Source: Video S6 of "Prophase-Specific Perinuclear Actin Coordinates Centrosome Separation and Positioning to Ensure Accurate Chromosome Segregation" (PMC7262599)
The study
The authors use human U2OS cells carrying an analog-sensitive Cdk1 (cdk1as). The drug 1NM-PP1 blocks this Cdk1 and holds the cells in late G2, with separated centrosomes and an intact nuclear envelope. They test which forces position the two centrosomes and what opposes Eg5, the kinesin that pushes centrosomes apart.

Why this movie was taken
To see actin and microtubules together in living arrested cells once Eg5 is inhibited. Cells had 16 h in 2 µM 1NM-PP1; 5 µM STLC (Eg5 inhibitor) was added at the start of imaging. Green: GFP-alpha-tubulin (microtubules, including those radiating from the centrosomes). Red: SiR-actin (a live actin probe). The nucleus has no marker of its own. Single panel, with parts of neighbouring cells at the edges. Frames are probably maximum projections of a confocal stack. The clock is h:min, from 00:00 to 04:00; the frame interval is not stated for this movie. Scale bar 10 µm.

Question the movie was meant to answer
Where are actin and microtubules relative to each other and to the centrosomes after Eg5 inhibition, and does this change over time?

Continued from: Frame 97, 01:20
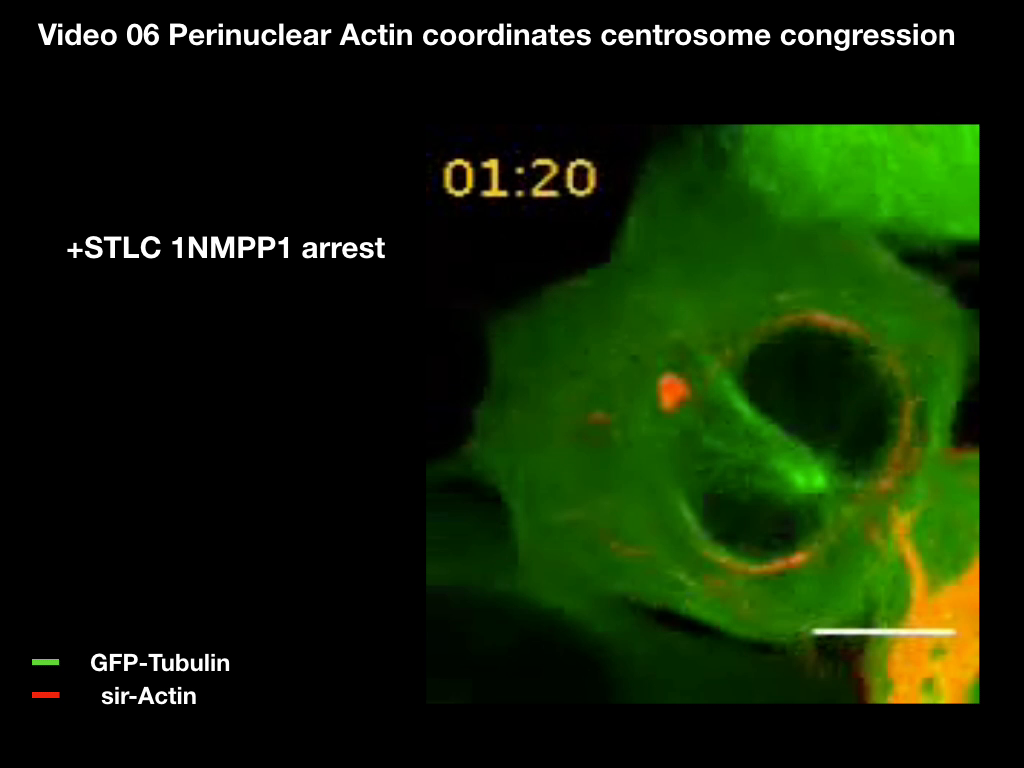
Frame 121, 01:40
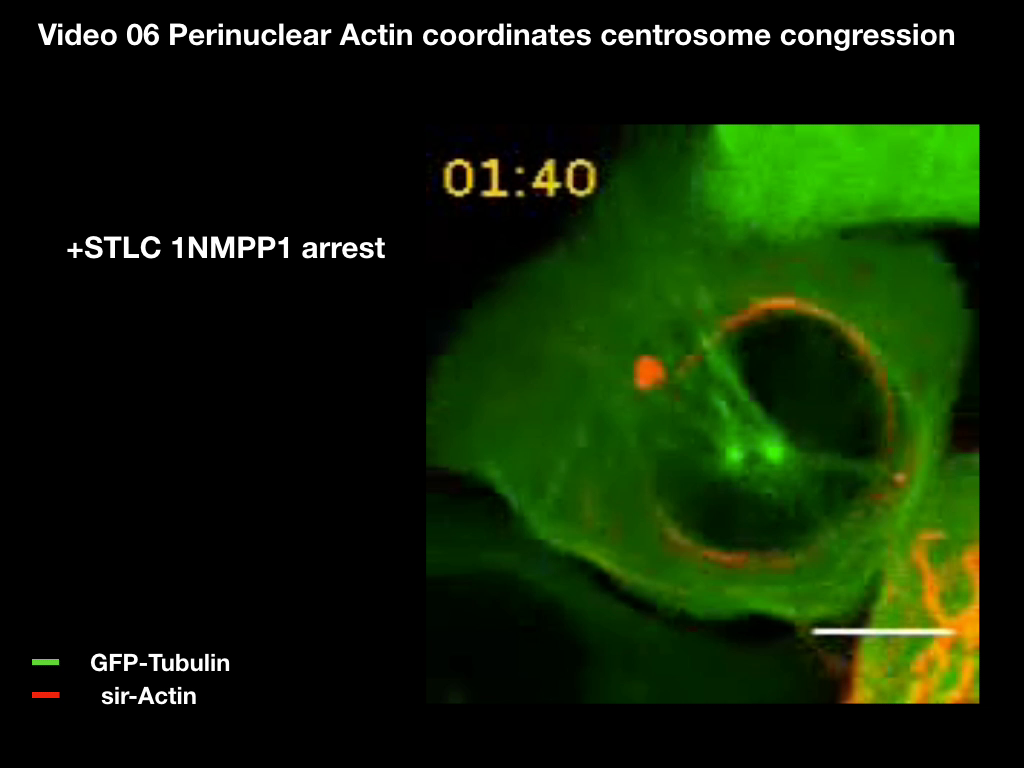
The pair's advance toward the side rim reverses and its tight pairing loosens, so the forces on the asters remain unsteady without Eg5. The centrosomes widen gradually from about 1.3 to 1.8 µm by 01:35 while moving back, then open to 2.8 µm by 01:40. The pair travels about 4 µm overall, and the nucleus shares only about a quarter of this, so the asters mostly slide back over the envelope. Uneven pulling on the two asters is plausible, though tilt could exaggerate the opening.

The single brush splits by 01:25 into several bundles, and by 01:40 each centrosome has its own, both running toward the end of the upper actin arc. Their persistence as the pair retreats weakens my suggestion that they push it forward. The dark lobes rejoin on the side the pair has left, while the tubulin-filled wedge remains behind the bundles, so the nuclear groove changes with the position of the asters.

SiR-actin becomes a more continuous upper and side rim. A thin microtubule reaches a small actin focus there, a possible contact in projection, but no actin bridges the centrosomes.

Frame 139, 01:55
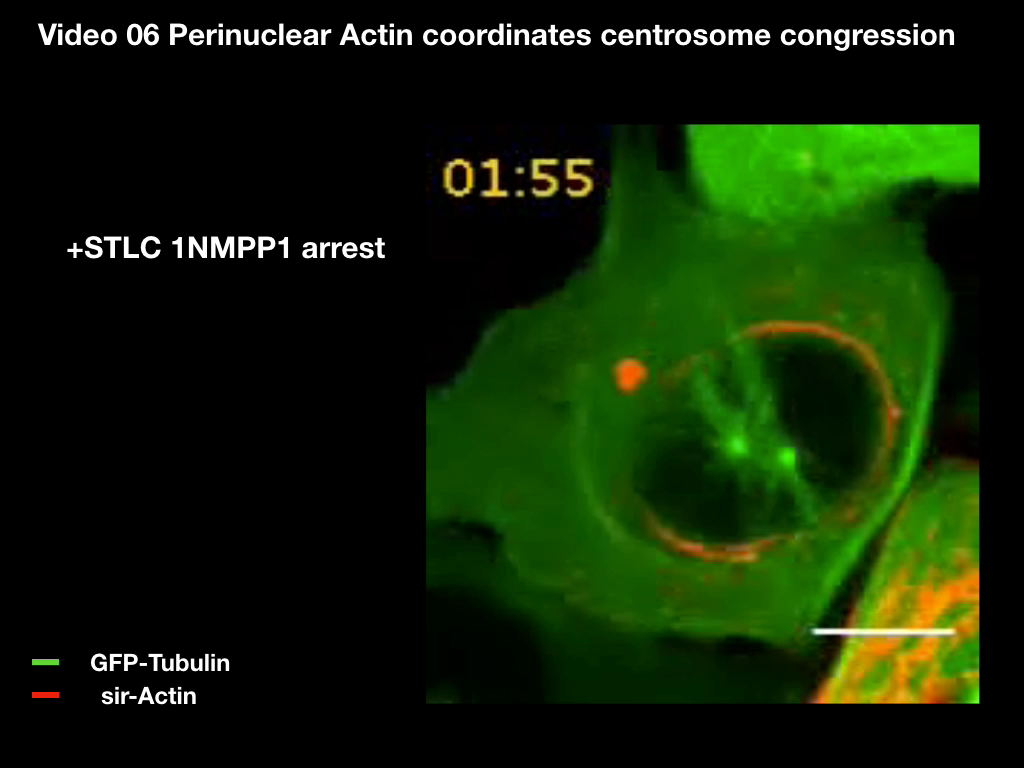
The centrosomes part further and then hold, so the inward bias seen without Eg5 can be outweighed for at least ten minutes. They open from about 3 to 4 µm by 01:45, settle near 3.5 µm, and their axis then swings by roughly 25°. Tilt could contribute, but the persistence suggests more than a brief excursion. Uneven pulling on the asters or microtubule pushing could cause it.

The long bundles toward the upper actin arc shorten into a splayed brush by 01:50, then reach the arc's end again by 01:55, while finer microtubules from the other centrosome extend to the opposite lower rim. Renewed outgrowth toward the arc suggests a favoured path, possibly the nuclear groove, which returns between two dark lobes as the upper rim sinks about 1.5 µm.

Perinuclear actin stays continuous above and below, without bridging the centrosomes. The side-rim focus no longer meets a visible microtubule, so that possible contact did not last. One flank retracts to a concave edge, and a thick microtubule bundle lines another.

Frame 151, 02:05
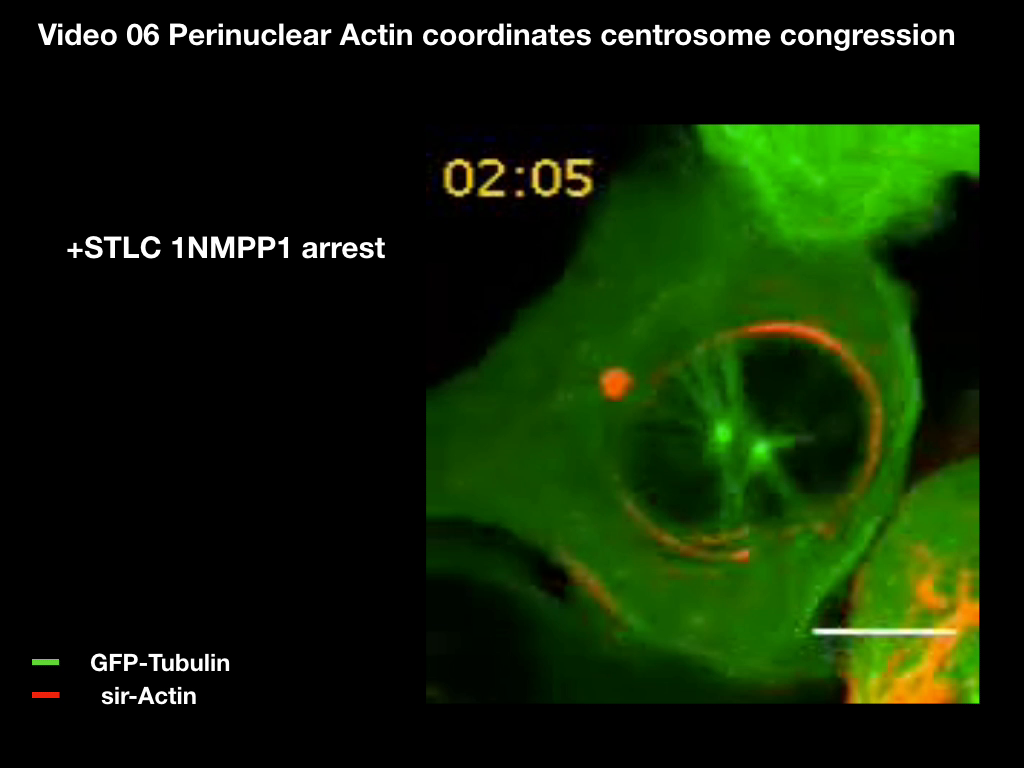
The inward bias slowly regains ground without Eg5: the centrosomes go from about 3.6 to 3.1 to 2.9 µm apart. This reverses only part of the recent opening, and each step is small enough for tilt to matter. The pair moves about 1.5 µm, much of it shared with the nucleus.

The one-sided bundles toward the upper actin arc shorten by 02:00. By 02:05 the asters have regrown as straighter fibres, fanning toward the end of that arc and reaching the lower rim, with a short spike toward the side rim. Outgrowth on several sides should balance forces better, perhaps explaining the slow approach. Dark regions still flank the fan on both sides and the nuclear outline hardly changes, so the groove neither clearly deepens nor disappears.

SiR-actin encloses more of the upper rim and forms two strands below, where microtubules end near the inner one. They could be anchored there, but contact is unproven and no actin joins the centrosomes. Actin also lines the retracted concave cell edge, consistent with tension.

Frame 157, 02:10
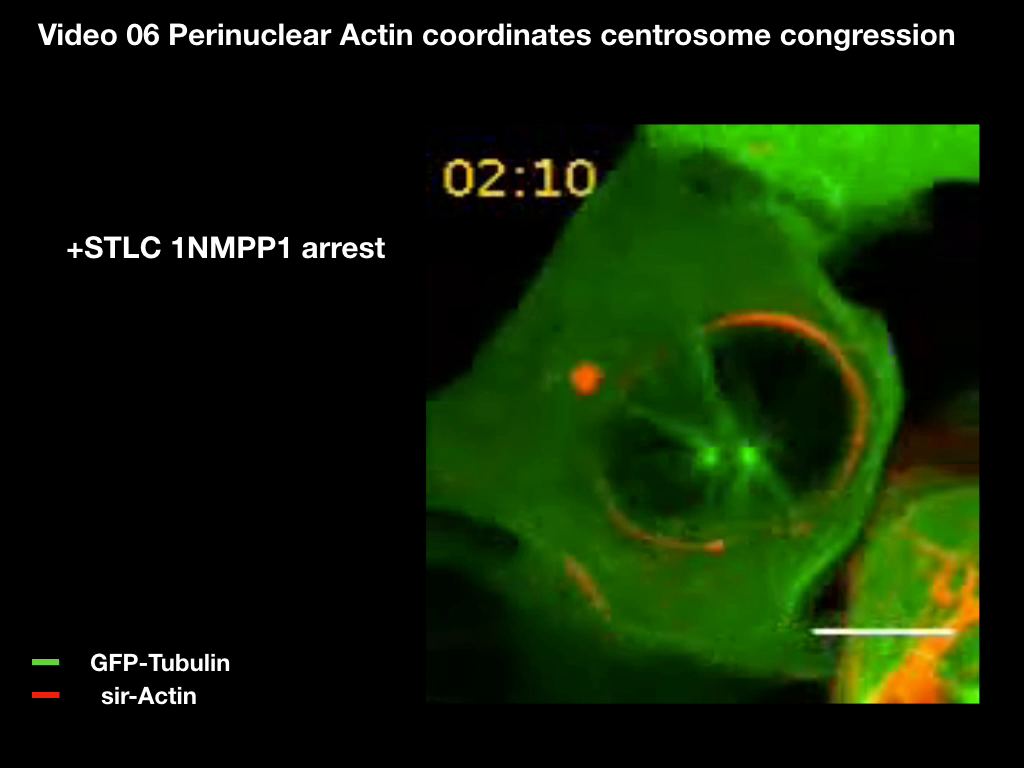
The slow approach continues without Eg5: the centrosomes go from about 2.9 to 2.7 µm apart while their axis turns by roughly 25°. The step is small, but it runs in the same direction as the two before it, as a weak, steady inward bias would produce. The nucleus shifts about 1.5 µm, but the pair moves in a different direction, ending about 1.5 µm closer to the lower rim relative to the nucleus. The asters therefore probably slide along the envelope as a loosely coupled unit.

The fan of straight microtubules reorganises into two diverging bundles, one ending beside the upper actin arc and the other near a faint actin remnant on the opposite shoulder. Between them, tubulin fills a broad wedge, so the groove seems to widen on that side. SiR-actin has faded across the wedge's mouth, so the envelope may fold where actin support is weak, or the fold may carry actin out of focus.

The short spike toward the side rim disappears, and the two lower actin strands now appear as one. No actin joins the centrosomes.

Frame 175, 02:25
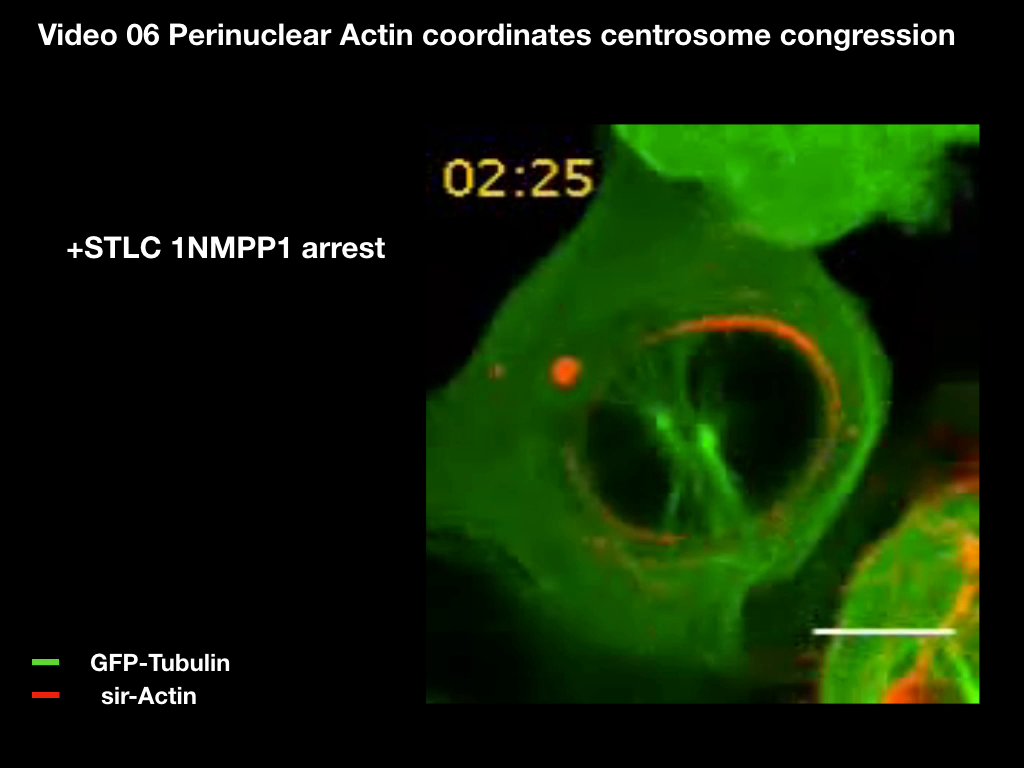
The slow approach reaches its closest point and then reverses without Eg5, so the inward bias still does not hold the centrosomes together: about 2.7 µm apart becomes 2.3 µm at 02:15, then about 3 µm and 3.4 µm by 02:25. The pair also reverses its recent slide, moving roughly 2 µm away from the lower rim relative to the nucleus, which itself shifts about 2 µm.

The two diverging bundles become a finer spray toward the upper rim, while thick bundles grow or gather toward the lower rim. The pair moves away from these, so pushing is possible again, though pulling on the upper fibres would look the same. The tubulin-filled zone now spans the nucleus between two dark lobes, suggesting a longer groove.

The upper actin arc extends across the groove's mouth, weakening my 02:10 idea that the envelope folds where actin is missing. Several microtubules end beneath this arc, but no actin joins the centrosomes. The lower cell flank retracts, perhaps helping shift the nucleus.

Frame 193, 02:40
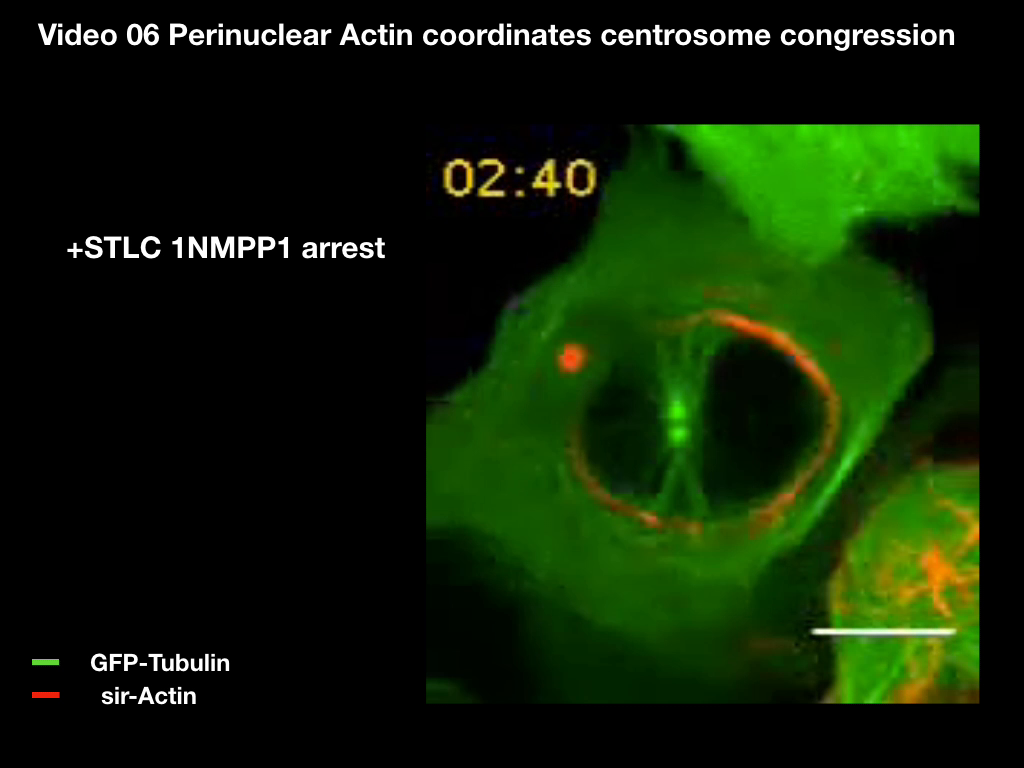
The inward bias wins again without Eg5, and the centrosomes close from about 3.3 to 3 µm by 02:30, then to roughly 1.5 µm by 02:35, where they hold. Most of the approach thus falls within five minutes. The pair then turns by more than 50° by 02:40, lining up with the long groove between the dark nuclear lobes. Its midpoint moves only about 1 µm, so this is mainly reorientation, though tilt may contribute.

The thick lower bundles thin into an inverted V, opposed by a narrow brush toward the upper rim. The asters now face opposite ways, so their pulling or pushing may be better balanced, or the groove walls may simply align the pair.

SiR-actin outlines the nucleus almost completely, with a fainter stretch on the upper shoulder. The upper arc becomes kinked near where the brush ends, possibly a site of microtubule force or the edge of the groove. Still no actin joins the centrosomes. One flank spreads about 3 µm into the gap, so cell-shape forces may also contribute.

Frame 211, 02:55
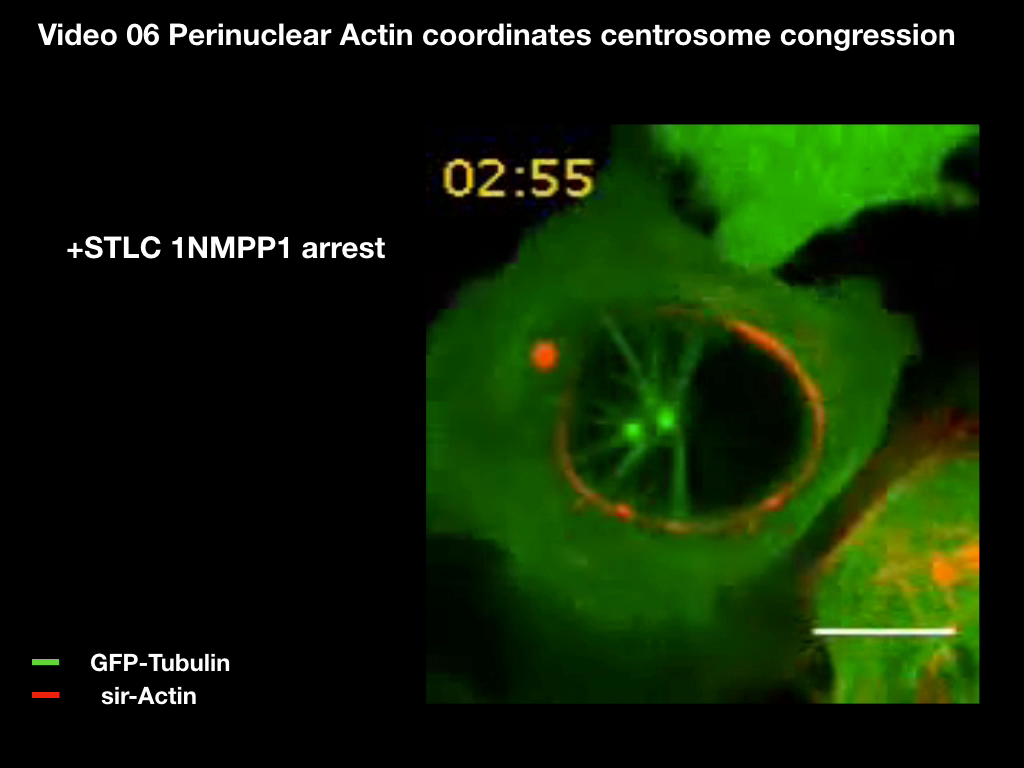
The close, groove-aligned pairing does not last: after drawing to about 1.3 µm at 02:45, the centrosomes part to about 1.7 and then 2.5 µm without Eg5, as their axis turns by roughly 70°. One stays near the groove, shifting about 1 µm with the nucleus, while the other moves about 3 µm into the neighbouring nuclear territory. This asymmetry suggests a local imbalance on one aster, though tilt may contribute.

The opposed brush and inverted V persist at 02:45. By 02:50 the departing centrosome has fibres on its leading side, and by 02:55 these fan across that half of the nucleus. Pulling on them could drive the separation, or microtubules may simply grow into newly available space. The other centrosome keeps a straight bundle reaching the lower actin-lined rim, a possible contact.

SiR-actin remains around most of the nucleus without joining the centrosomes. Its upper kink smooths as the brush splays, supporting a reversible deformation there. The cell also retracts beside its upper neighbour and spreads on the opposite flank, perhaps helping shift the nucleus.

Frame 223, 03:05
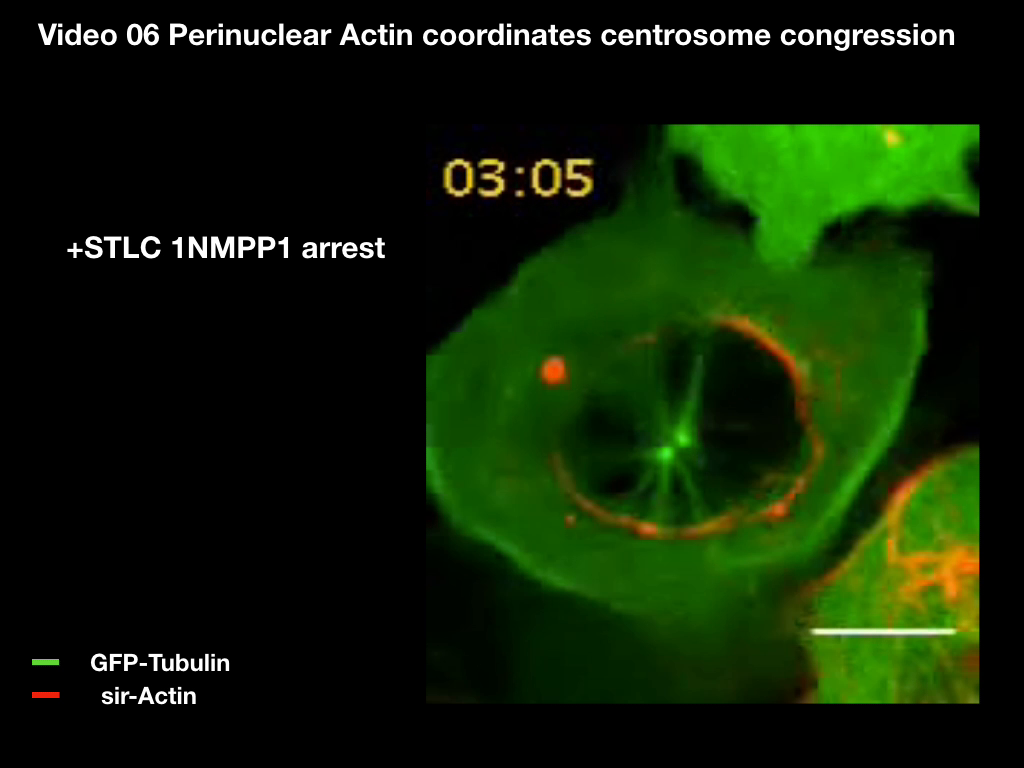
The inward bias returns without Eg5, undoing the recent separation: the centrosomes close from about 2.4 to 1.7 µm by 03:00 and 1.5 µm by 03:05, while their axis turns by roughly 25°. The pair moves more than 2 µm toward the middle and lower part of a nucleus that shifts far less, so the asters probably slide along the envelope.

The fan beside the centrosome that had departed disappears by 03:00, replaced by opposed brushes. By 03:05 one centrosome has a straight bundle toward the upper rim and the other a spray toward the lower actin arc. Losing the sideways fibres could remove the pull that separated them, and two dark lobes suggest the groove is back.

SiR-actin buckles sharply along the side rim at 03:00, then partly smooths, with a short inner strand nearby. No prominent microtubule bundle reaches this kink, so envelope wrinkling or cell-shape forces are plausible. Actin fades from the opposite shoulder and still does not join the centrosomes. Tubulin now lines smoother cell edges as the cell reshapes.

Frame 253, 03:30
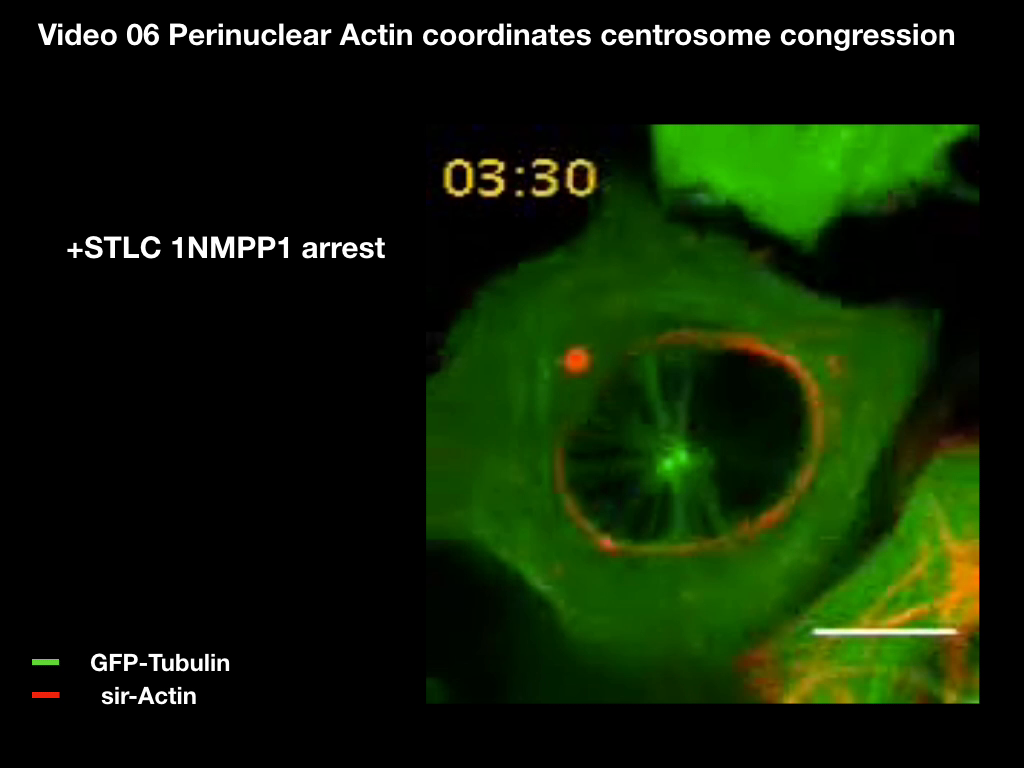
The inward bias again overcomes a brief separation without Eg5. The centrosomes jump from about 1.5 to 3.7 µm apart by 03:10, return to about 2.3 µm by 03:15, hover near 2 µm, then reach just over 1 µm by 03:30. They remain two foci, and their midpoint ends up shifted by only about 1 µm, roughly as far as the nucleus, so this close pairing happens almost in place.

The opposed brushes become a broader array by 03:25. At 03:30 its fibres fan across one half of the nucleus, with bundles toward the upper and lower rims, while the other half stays nearly bare. The pair tightens despite these sideways fibres, weakening my 03:05 idea that losing them permits closure.

SiR-actin's side-rim kink smooths by 03:15, and actin then encloses most of a rounder nucleus, with a gap near the dense clump. Some microtubules end near this ring, a possible place to pull or anchor, but no actin joins the centrosomes. The cell meanwhile separates from its upper neighbour, perhaps relaxing envelope strain.

